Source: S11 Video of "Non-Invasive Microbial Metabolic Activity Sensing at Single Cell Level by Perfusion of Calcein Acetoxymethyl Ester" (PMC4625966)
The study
The authors grow wild-type Corynebacterium glutamicum ATCC 13032 as single-layer microcolonies in 1 µm high microfluidic chambers at 30 °C. They perfuse calcein acetoxymethyl ester (CAM) continuously and follow single cells by time-lapse microscopy while nutrients are withdrawn or antibiotics are added.

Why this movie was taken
It is the intermittent carbon supply experiment. Cells start in minimal medium with glucose (label CGXII + 4 % GLC), are switched to medium without glucose and protocatechuate, then returned to glucose medium. The text gives the switches as about 4 h and about 15 h; the exact times in this file are not stated. One field is shown: phase contrast (grey) with calcein fluorescence (shown blue). Non-fluorescent CAM becomes fluorescent calcein when cut by esterases inside cells; brightness reflects calcein formed and retained. Images were taken every 8 min; the printed clock runs from 0.1 to 22.4 h. Scale bar 10 µm.

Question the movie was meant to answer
Do growth, division, cell size and calcein brightness change when the carbon supply changes, and do all cells behave alike?

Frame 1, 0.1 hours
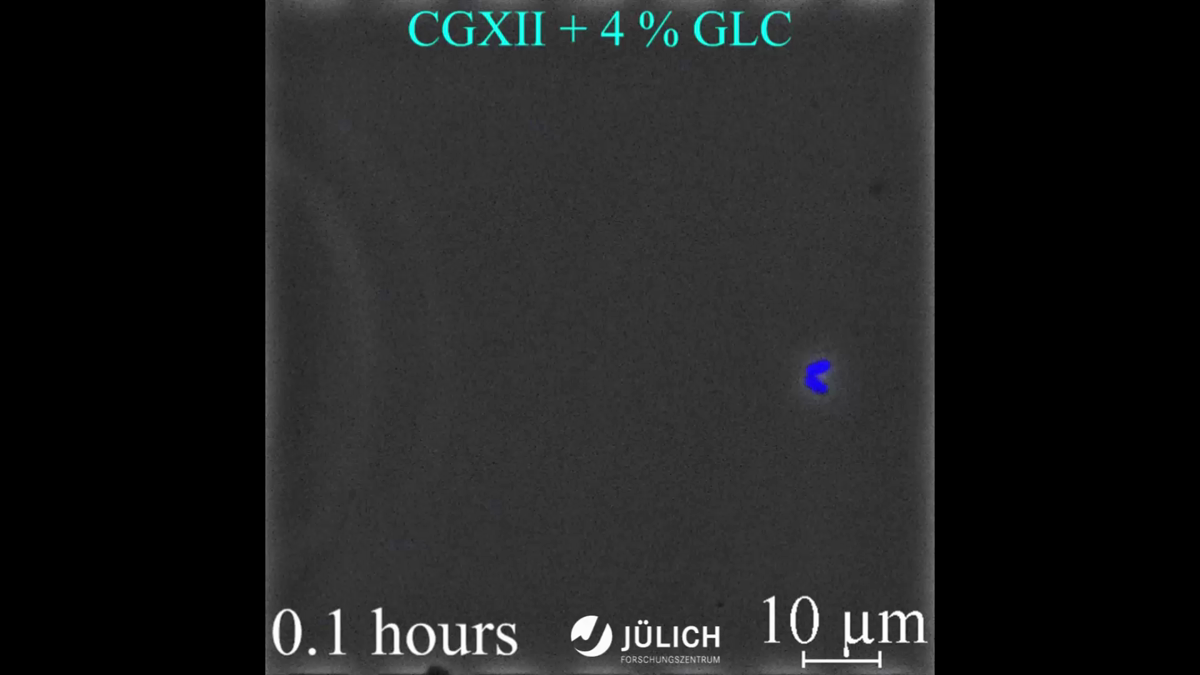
The founders of this microcolony are two *Corynebacterium glutamicum* rods, each about 3 µm long, fed glucose in a chamber so shallow that their descendants must spread as a single layer. In other work, this species elongates by inserting wall at its poles, then splits at a mid-cell septum. The outer wall layer tears on one side first, snapping the daughters into a V. The two cells here meet at one end in such a V, so they are probably sisters from a recent division, although the division itself was not filmed.

CAM enters uncharged, and intracellular esterases cut it to charged calcein, which leaves poorly except by export. Brightness therefore sums CAM entry, cleavage, retention or efflux, and dilution by growth; it is not a direct readout of metabolic rate. Both cells are already strongly and similarly labelled, so they have active esterase and envelopes that hold calcein; they were probably loaded before or just as recording began. Display saturation could hide differences between them.

One frame cannot show growth rate. Glucose supplies both energy and wall precursors, so withdrawing it should test whether growth and division stop while esterase activity persists, whether energy-dependent efflux changes calcein levels, and whether all cells recover alike.

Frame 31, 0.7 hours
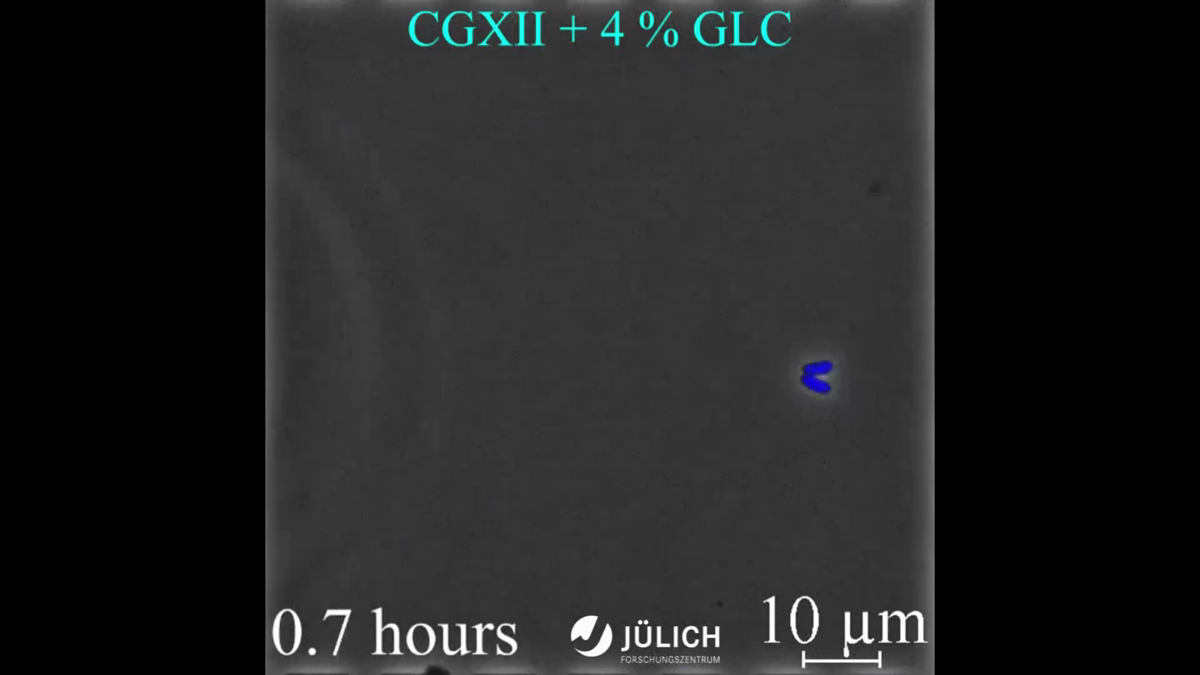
Both sisters are growing on glucose: each rod lengthens from roughly 3 to about 4 µm in 0.6 h, with little change in width. That fits the polar wall insertion expected in this genus, although the frames cannot show where the new wall goes in. Neither cell has divided. The V between them also narrows as they lengthen, and they now lie closer to side by side with their hinge ends still touching. Probably the remaining wall connection keeps folding after the snap, or growth against the shared contact turns them.

Calcein dims modestly and gradually in both cells while the medium is unchanged, so this is not a starvation response. If formation no longer keeps pace with volume, growth alone would dilute the dye; export, bleaching or a small focus change could add to it. Both still hold clear signal, so esterase product is retained, and their similar decline gives no sign yet of different behaviour between sisters.

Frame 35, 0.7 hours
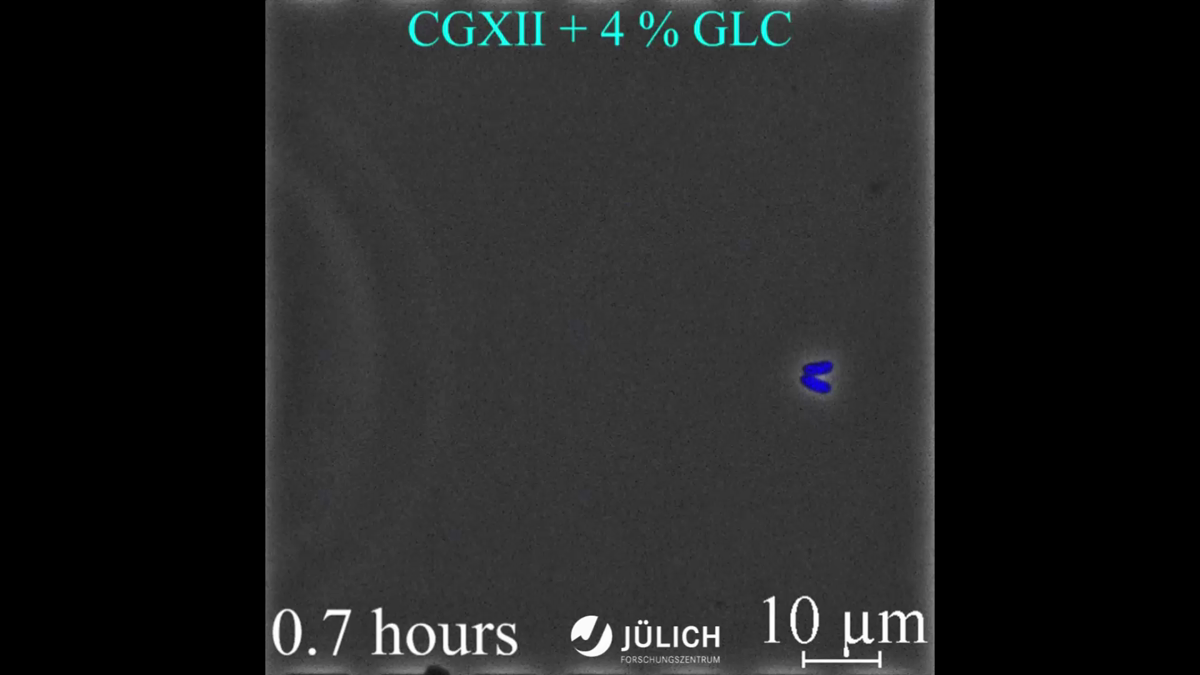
The sister cells show no resolvable growth, division or change in calcein here, because the clock still reads 0.7 hours and probably no new time point has been recorded. Both keep their length of about 4 µm, their contact at the hinge end and their open V, and neither shows a clear septal constriction. The slightly crisper cell edges come with a change in grain across the whole field, so they reflect video encoding rather than any change in the envelope.

Calcein stays similar in the two sisters, with no sudden loss from either cell, so both still hold the esterase product while glucose is supplied. This adds nothing on whether the earlier modest dimming continues, and the lack of elongation is not a growth pause: even the normal 8 min imaging step would add only a small fraction of a cell length.

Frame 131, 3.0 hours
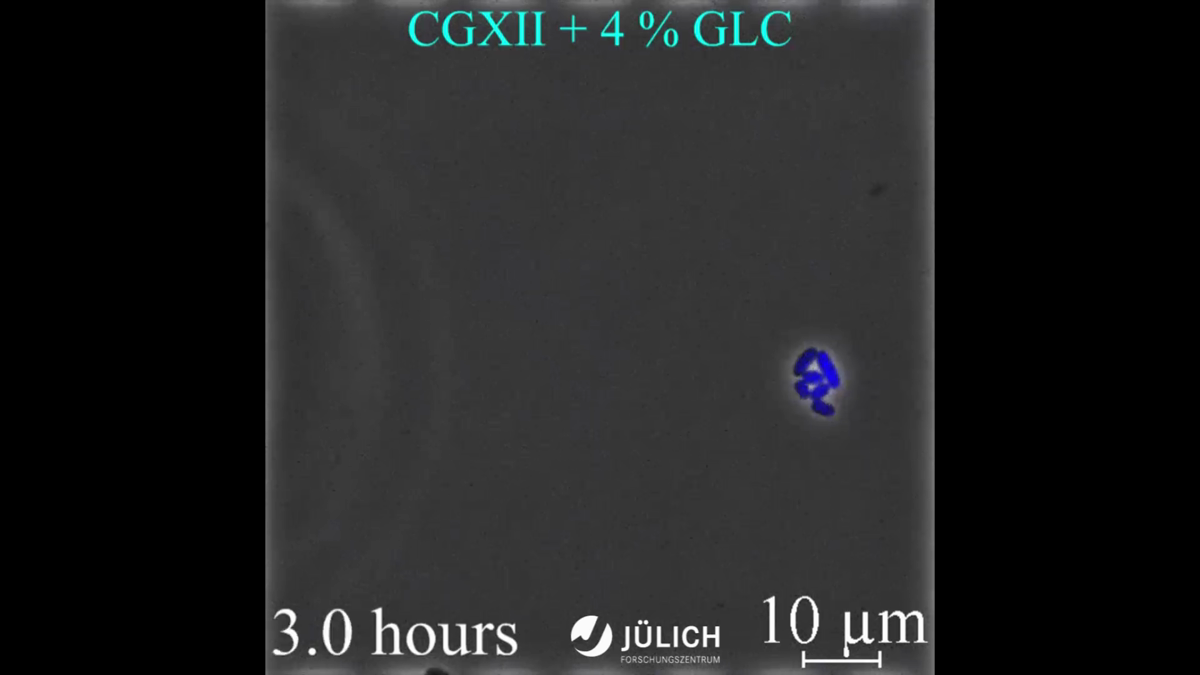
The microcolony is in active growth on glucose, going from two cells to six. Both founders lengthen to roughly 4.5 to 5 µm and fold almost parallel by 1.4 h, then divide one imaging step apart, the lower at 1.5 h and the upper at 1.7 h, into shorter daughters set at a sharp angle, as expected of snapping division. The four daughters then elongate. By 3.0 h both descendants of the lower founder have divided again, after about 1.3 and 1.5 h, while the upper pair remain undivided and longer. The founders divided nearly together, but the two lineages are now out of step, probably through small differences in birth size or growth rate.

Calcein differs between the upper sisters from the moment they snap apart: one stays clearly brighter than the other through to 3.0 h, although their mother showed only a slight difference between its two halves. Dilution by similar growth cannot easily explain this, and septation alone dilutes nothing, so CAM entry, esterase activity, export or inherited dye may differ. This heterogeneity precedes any glucose withdrawal.

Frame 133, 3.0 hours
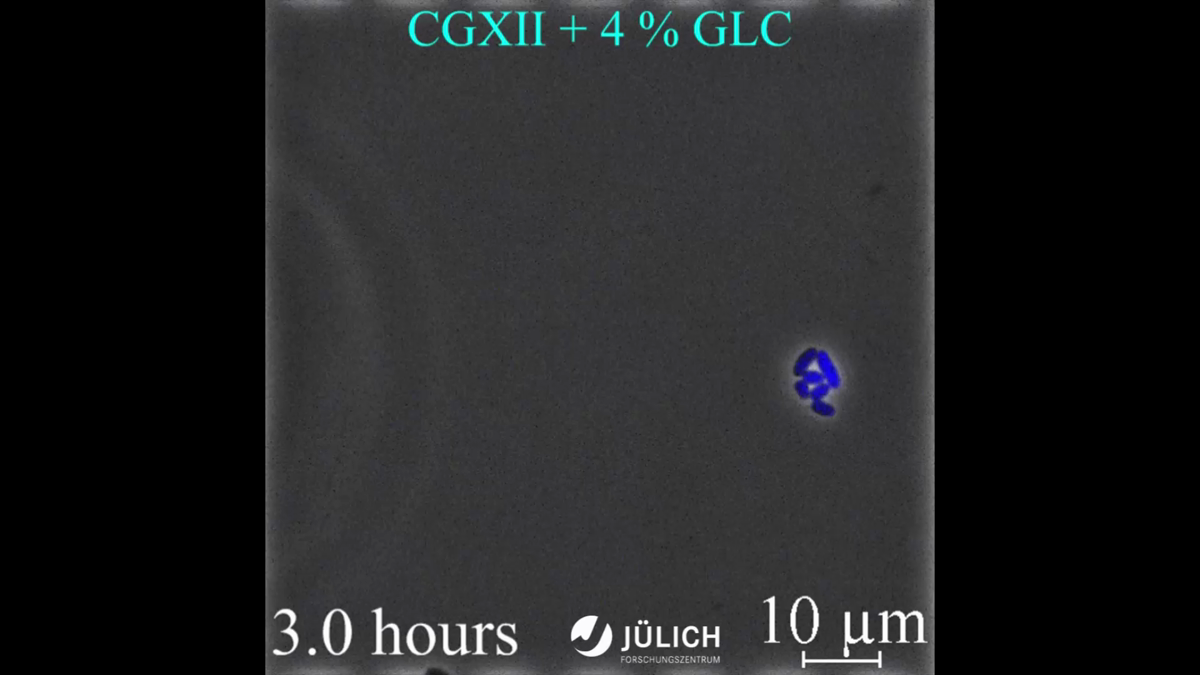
The six cells show no resolvable growth, division or change in calcein here. The clock still reads 3.0 hours, so this is probably the same time point shown again, and the unchanged cell lengths and contacts say nothing about growth rate. The grain that changes across the empty chamber comes from video encoding and not from the cells.

The difference between the upper sisters survives that change in grain: one remains clearly brighter than the other, so the contrast is unlikely to be a compression artefact. A repeated time point cannot show whether the difference is stable, growing or fading, nor separate unequal CAM entry and cleavage from unequal export. All six cells still hold calcein on glucose, so the colony enters the coming carbon withdrawal with its esterase product retained but already unevenly distributed.

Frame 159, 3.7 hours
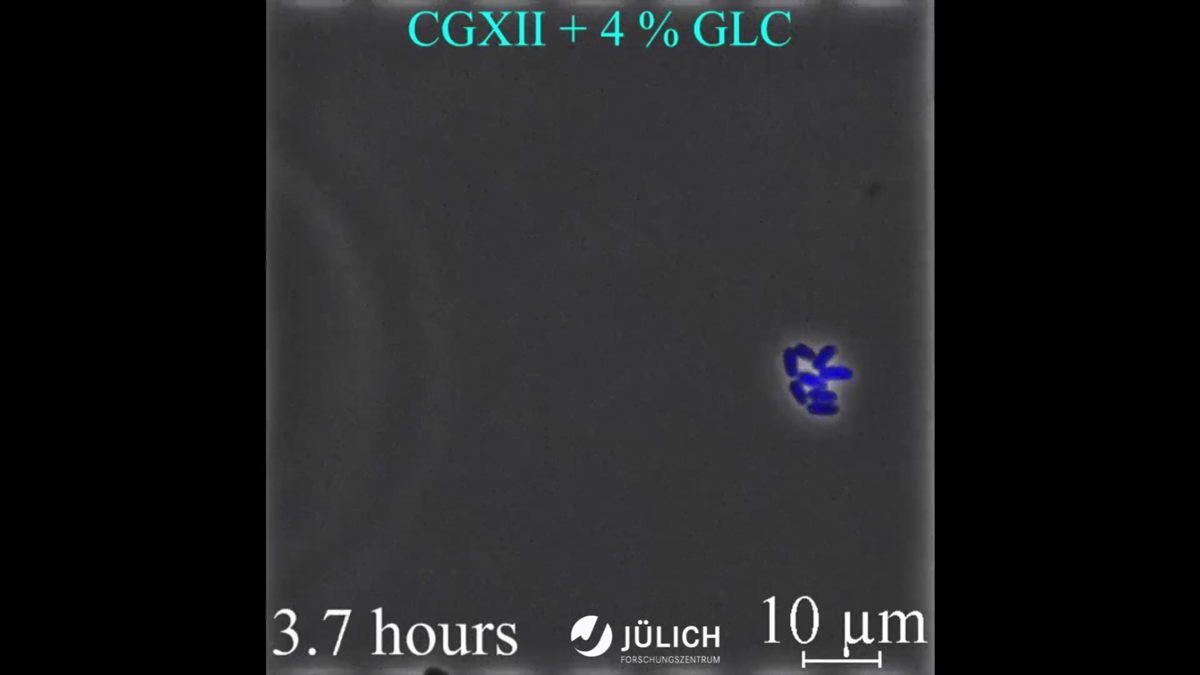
The microcolony completes its second round of division on glucose, going from six cells to eight as the two lagging upper sisters split. The brighter one divides first, between 3.1 and 3.2 h, and the dimmer one follows by 3.4 h. In each case a nearly straight rod becomes a sharply angled pair within one imaging step. That abruptness fits the snapping division known in this genus, with slow elongation followed by sudden rupture of the outer wall. Born at 1.7 h, these sisters took roughly 1.5 to 1.7 h to divide. The four lower cells lengthen without dividing, and two fold almost side by side.

Calcein differences partly follow lineage: the dim mother leaves two dim daughters, while the bright mother's daughters start brighter, though the outward-pointing one soon looks brighter than its sister. Inherited dye probably explains the family likeness; unequal CAM cleavage or export could explain the new divergence. Glucose is still supplied, so none of this is a starvation response.

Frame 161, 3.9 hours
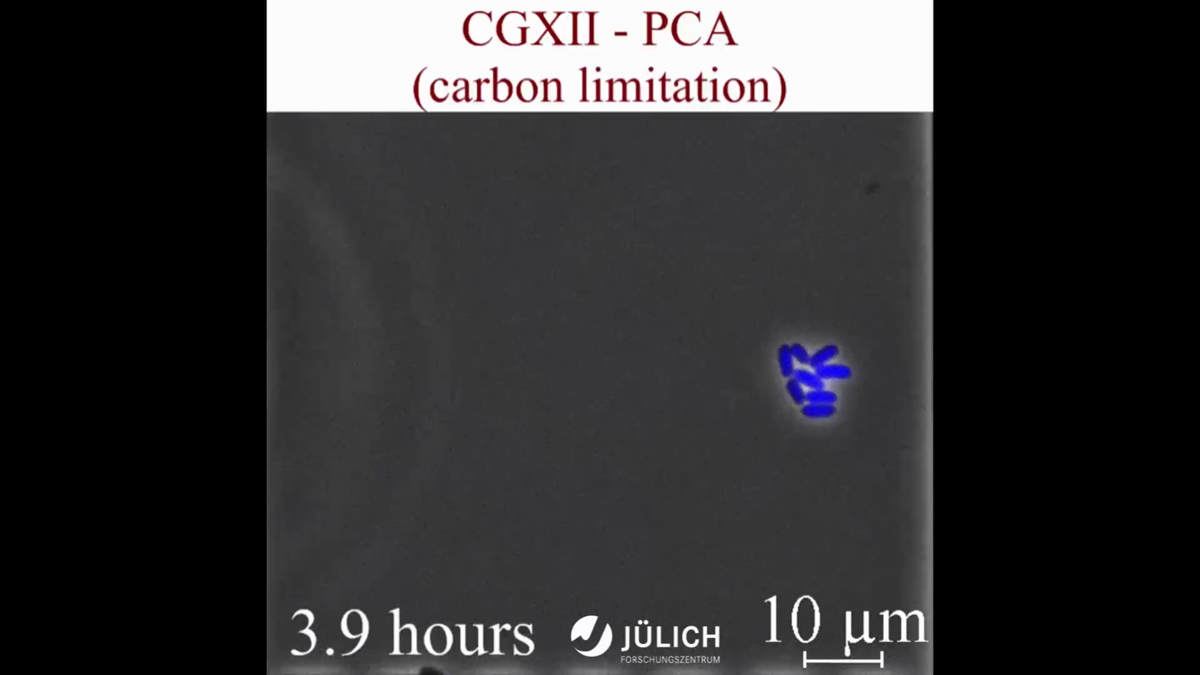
All eight cells gain calcein soon after their carbon is withdrawn: the medium label now reads carbon limitation, and within about 0.2 h even the dim pair descended from the dimmer upper sister looks about half as bright again. Slower dilution cannot explain this, since growth at the earlier rate would have diluted the dye by only about 10% in that time. Starvation need not explain it either: in companion colonies of the same study, cells switched to medium lacking only iron, or only protocatechuate, brighten just as abruptly although glucose is still supplied. Fresher CAM, or some other effect of changing the medium, is therefore the best reading of this first rise. A fall in energy-driven export could add to it, because esterases cut CAM without needing ATP. The rise does not show faster metabolism.

The lineage differences seen on glucose persist: the right-hand and central cells are now near the display limit, while the dim pair and one lower-left cell lag well behind. No cell divides, and lengths hardly change, but 0.2 h is too short to tell whether growth has stopped.

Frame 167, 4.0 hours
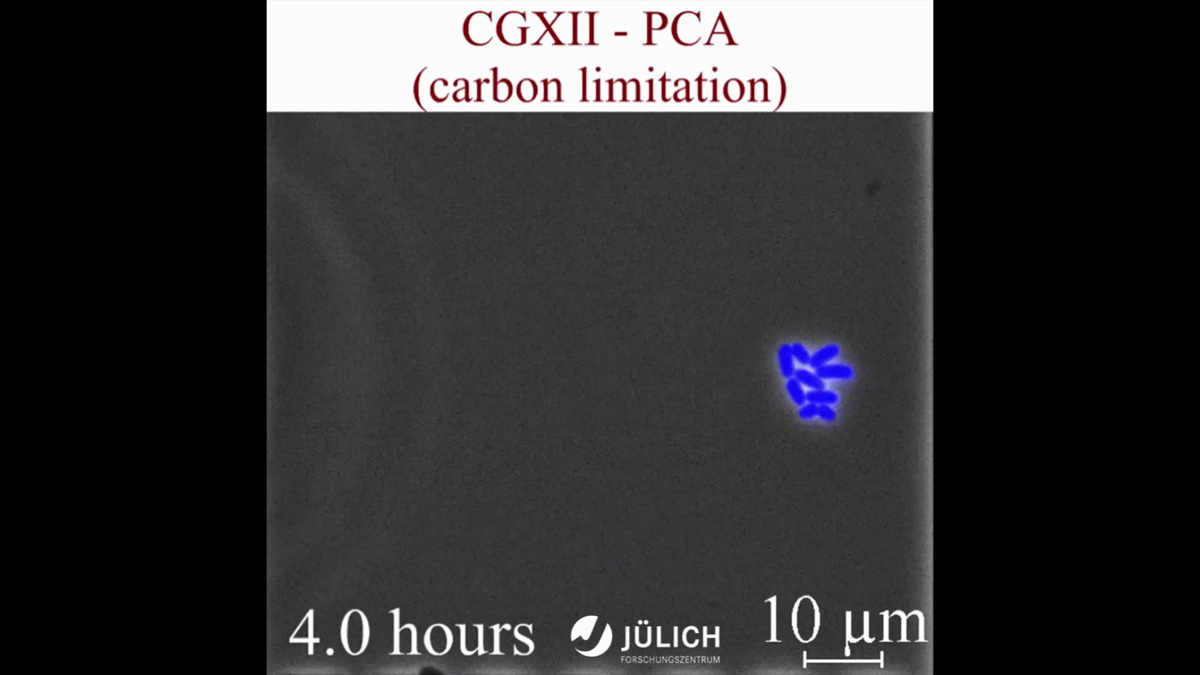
One cell still divides after glucose withdrawal: the lowest cell, in the lower founder's lineage, snaps within one imaging step into two daughters about 2 µm long set at an angle, making nine cells. This cell probably built its septum while glucose was still present. Breaking the outer wall is largely mechanical, so it could follow with little new synthesis; residual or stored carbon could also have helped. The other seven cells do not divide, and total cell area gains only 1 to 2%, less than the 5 to 6% expected of one imaging step on glucose. Growth has probably slowed already, although one step cannot settle it.

Calcein keeps rising in every cell, including both newborns, and now fills the rods out to their edges, where dark rims showed before. This continued rise fits cleavage outpacing export, with fresher CAM from the medium change still a likely contributor. The faint calcein glow around the colony is more likely blur from bright cells than leaked dye. With the display near saturation, apparent uniformity does not show that all cells respond equally.

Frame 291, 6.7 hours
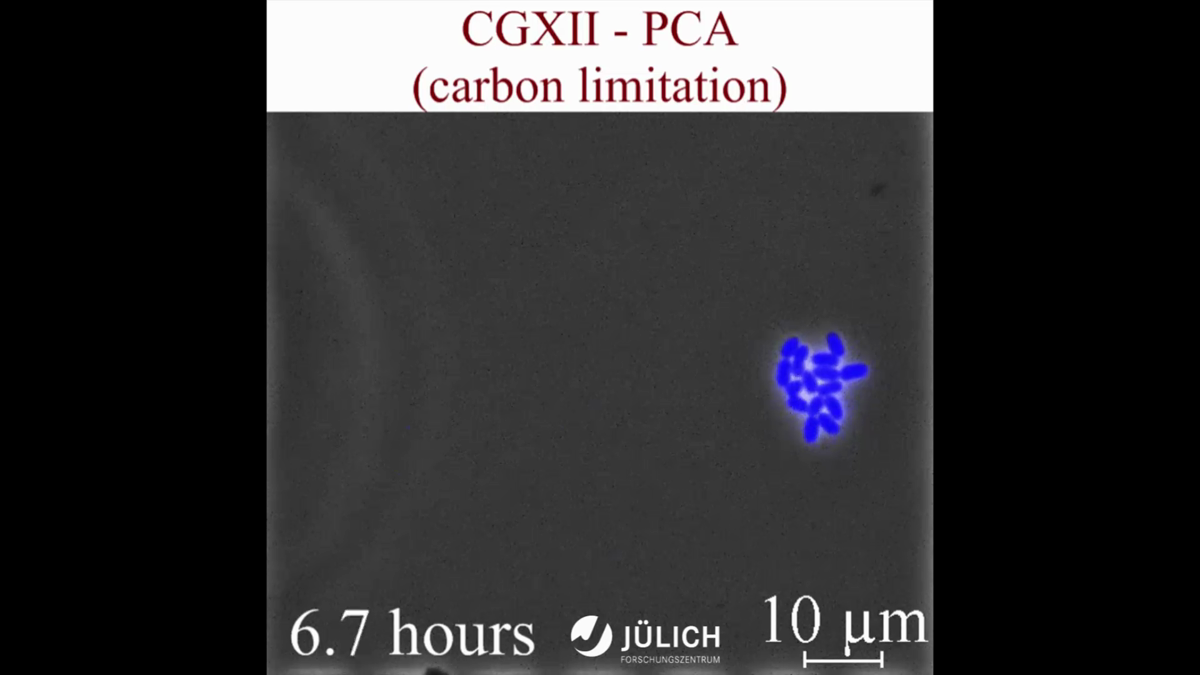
The microcolony first stalls and then grows slowly without glucose, while division runs ahead of growth, so the cells become shorter. Total cell area gains only about 5% between 4.0 and 4.8 h, then rises steadily to nearly 40% above its 4.0 h value by 6.7 h, far slower than on glucose. Cell number meanwhile goes from nine to ten by 4.4 h and about fourteen by 5.3 h, with four divisions bunched after 4.9 h, then adds one more between 6.3 and 6.7 h. Nearly every cell present at the switch has now divided once. Most end near 2.5 to 3 µm, where many undivided rods were about 4 µm at 4.0 h. Completing committed cycles with little new mass would produce this reductive division.

A pause followed by renewed slow elongation, seen for example in the lowest pair, suggests that the cells switch to another source of carbon. Stored glycogen could serve briefly, although in other work this species uses it to even out short fluctuations and not as a long-term reserve (PMC3755335); traces of glucose are another possibility.

Calcein stays near display saturation in every cell, so all still retain esterase product through division, though equal brightness cannot be inferred. In companion colonies that kept glucose, the rise at the switch faded within about an hour, so this persistence, unlike the first rise, does follow carbon loss. Differences are clearer in division timing.

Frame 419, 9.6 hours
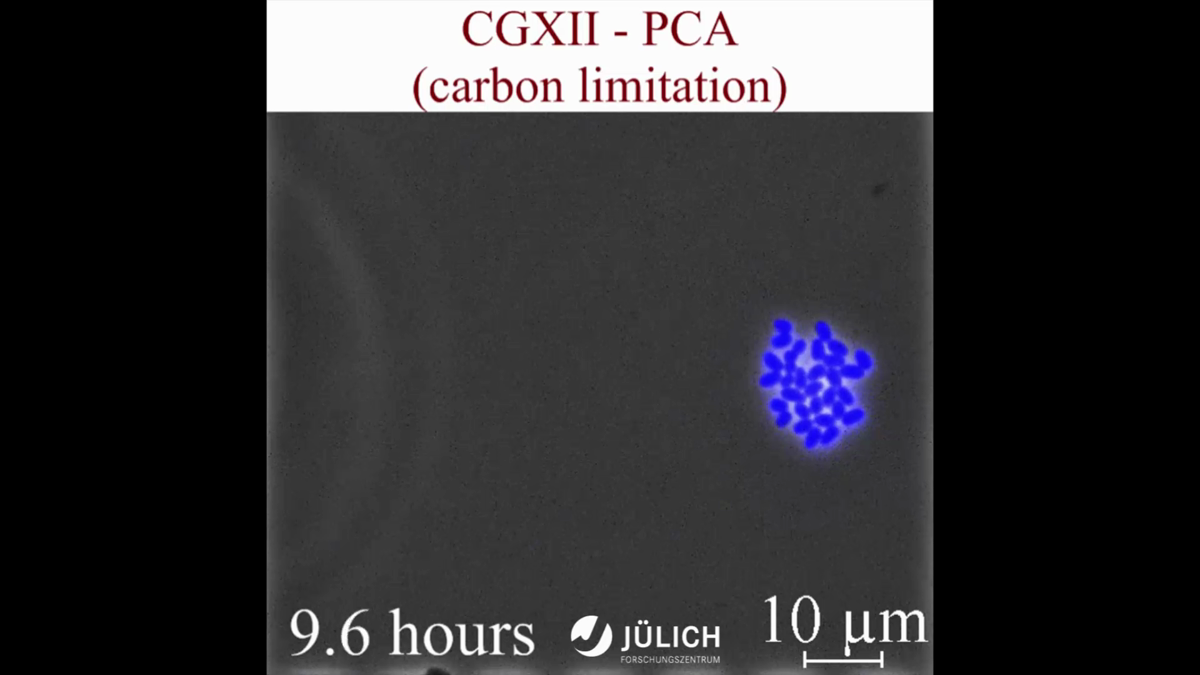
The colony runs through a second reductive round without glucose and then pauses. It rises from about fifteen cells to about thirty, starting with the lowest cells by 6.8 h, then spreading through the colony until the last clear splits by 8.9 h. Total cell area grows only about 1.5-fold over the interval, with a doubling time above four hours until 9 h, and from 9.2 to 9.6 h neither division nor growth is resolvable.

Some cells lengthen before splitting, such as the late upper-right one, so biomass still increases, but less than cell number: most cells are now about 2 to 2.5 µm long. Two rounds since the switch mean that finishing one committed cycle, my earlier explanation, is not enough. Other work finds that this species carries at least two complete chromosomes per cell, overlaps replication rounds when growing fast, and stays at least diploid even after long starvation (PMC5461407). Copies made on glucose could therefore have served early divisions, but two rounds probably needed some new replication as well as wall, paid for by reserves or trace carbon. Running short of these would explain the pause.

Calcein stays near saturation in every cell, so the envelopes hold their dye, but this cannot show whether esterase or efflux activity is changing. Cells differ by over an hour in division timing but share the small final size.

